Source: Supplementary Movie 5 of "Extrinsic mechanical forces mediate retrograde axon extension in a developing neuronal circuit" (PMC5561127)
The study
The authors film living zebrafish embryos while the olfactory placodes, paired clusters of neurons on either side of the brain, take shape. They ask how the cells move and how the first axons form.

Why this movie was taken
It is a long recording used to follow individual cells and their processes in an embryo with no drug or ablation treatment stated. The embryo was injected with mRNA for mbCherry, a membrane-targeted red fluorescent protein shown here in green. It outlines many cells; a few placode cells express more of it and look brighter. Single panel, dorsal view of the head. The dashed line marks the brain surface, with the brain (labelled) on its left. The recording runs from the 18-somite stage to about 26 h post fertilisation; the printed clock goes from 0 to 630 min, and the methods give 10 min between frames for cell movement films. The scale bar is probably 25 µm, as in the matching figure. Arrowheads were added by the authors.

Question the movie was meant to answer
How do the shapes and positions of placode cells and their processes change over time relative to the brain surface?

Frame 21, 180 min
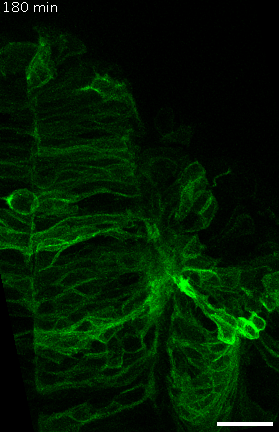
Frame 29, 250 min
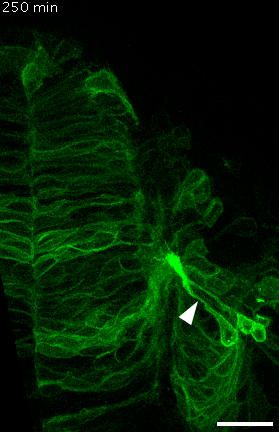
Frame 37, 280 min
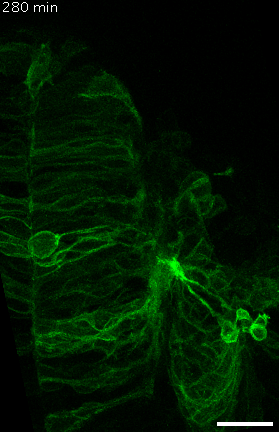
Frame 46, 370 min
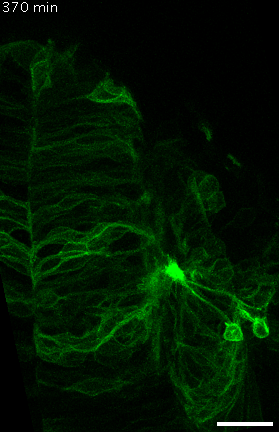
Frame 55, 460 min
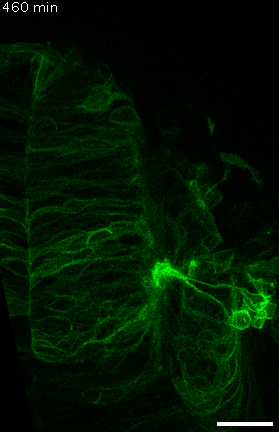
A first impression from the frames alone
A long-lived tangential brain cell with a tail along the surface, possibly an early neuron. The notes do not mention this cell. From about 170 min a bright, crescent to stellate profile sits at the anterolateral basal surface and is followed to about 460 min. Most brain cells are radial, but this one lies tangentially. At about 210 to 350 min its tail follows the basal margin backward, toward the side where the olfactory terminal lies. From other work, early telencephalic neurons are superficial and extend axons in the first day. It may be such a neuron, sharing a margin route with olfactory axons (inference). The tail could also be the margin itself cut edge-on, or a surface cell pressed against the brain.

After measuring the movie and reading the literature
Brain-edge cell with short, changing surface tail
In one zebrafish embryo, one bright cell stays at the front corner of the brain for about five hours with a short process along the brain surface that lengthens and shortens, but the movie does not show that the cell is a neuron or that its process joins the olfactory axons.

What could not be tested comes first: there is no z-stack, neuronal marker or later fate for this cell, and it is one cell in one embryo. Its identity is therefore undecided.

The cell itself is real. At the front outer corner of the brain the margin signal is 1.2-1.6 SD above brain interior in frames 14-16, jumps to 5.0 at frame 17 (140 min), is 5.2-12.5 in frames 23-49 and is lost by frames 59-60, while the margin further back stays dark until about frame 58. Zooms show a membrane-outlined body with a nucleus-like lumen, a pointed medial end, filopodia and a tail running backward along the surface. The tail is thus not just the brain edge seen end-on.

The body moves about 9 um in 300 min, about 5 um after drift correction, measured in a fixed window that favours small values. The tail does not advance steadily. In 19 of 31 frames it measures 7-21 um with no trend; in 12 the tracer failed, often with a tail visible by eye. Its tip lies about 80 um from the olfactory terminal at frame 41. A thin line at frame 40 goes further, to about 60 um, in that frame only. Later the tail fades and the body rounds and flattens. The movie projects only 23 um, so retraction and leaving the slab look alike.

A young telencephalic neuron or non-apical progenitor is my first choice, at about 35%. Dorsorostral neurons start axons at 20 hpf and telencephalic axons grow from the basal end of the radial process. Against it, anterior brain lacks ngn1:gfp, and the tail is near the size of ordinary progenitor extensions measured in spinal cord. A surface or placodal cell pressed against the brain is nearly as likely: in Movies 7 and 10 converging placode cells lay processes along this surface. An ordinary bright progenitor bending round the corner is third.

The cell repeats in 0 of 5 other movies, none a fair test. Movie 2 shows thin ngn1+ fibres on the anterior margin, but these come from the posterior clusters and say nothing about this cell.

Fig. 3h shows the cell at 300 min without comment; I found no mention in the text, descriptions or reviews searched. The Supplementary Figures could not be opened. The nearest paper, PMC6584357, describes transient basal protrusions in spinal cord and none in 16 of 16 telencephalic neurons. One unidentified cell cannot challenge that. The shape is confirmed; the neuronal reading and the shared axon route are not shown.

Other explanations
1. Non-neural or placodal cell on or pressed into the surface (neural crest, mesenchyme, straggling anterior placode cell), about 30%. For: stellate shape, outer filopodia, abrupt arrival at frame 17; converging placode cells put out tangential posterior-pointing processes on the brain in Movies 7 and 10. Against: appears inside the brain contour, though a projection can fake this by overlap; does not converge backward.
2. Bright ordinary progenitor with a basal endfoot bending round the corner, drifting through the slab, about 25%. For: short fluctuating tail; only 23 um projected; arrival and loss coincide with slice changes. Against: body and lumen at the basal surface for hours, no continuous apical process seen.
3. Margin edge-on or many endfeet, about 5%. Against: no such signal on this margin in frames 14-16 or further back; tail continuous with body.
4. Other, including macrophage, about 5%; a macrophage is unlikely as the cell stays put (inference).

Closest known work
Nearest, opened: PMC6584357. Spinal neurons and non-apical progenitors extend basal-surface protrusions (42.6 +/- 20.2 um each, 6.8 +/- 2.2 h) and retract them; 16 of 16 dorsal telencephalic neurons (20-40 hpf) do not. Same: a process along the basal surface for hours without net growth. Differs: forebrain, one shorter visible tail, unknown identity and fate. Left as new: at most one undocumented cell.
PMC5356445 (opened): non-apical progenitors in telencephalon; no matching tail in passages read.
PMC6372587 (opened): dorsorostral neurons extend axons from 20 hpf.
PMC3351449 (opened): lhx5 telencephalic neurons migrate medial to lateral at 20 hpf, then project ventrally.
PMC3520737 (opened): anterior commissure near the rostral tip at 24 hpf.
PMC5561127 (opened): source paper, shows but does not mention the cell.
PMC3601810 (not opened): neural crest in olfactory region, a lead for rival 1.

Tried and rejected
Threshold segmentation merged body and tail. The strip plot mixes body and tail and locates the tip poorly. The ridge tracer failed in 12 of 31 frames, so no growth rate is claimed. A bright bar in the body at frames 51-52 was considered as a cleavage plane; two clear daughters do not follow. The frame 40 line was not taken as axon growth, being in one frame, but it is reported as evidence for a longer process. Movie 2 fibres were considered as a repeat; they emerge from the ngn1+ clusters and are a different structure.

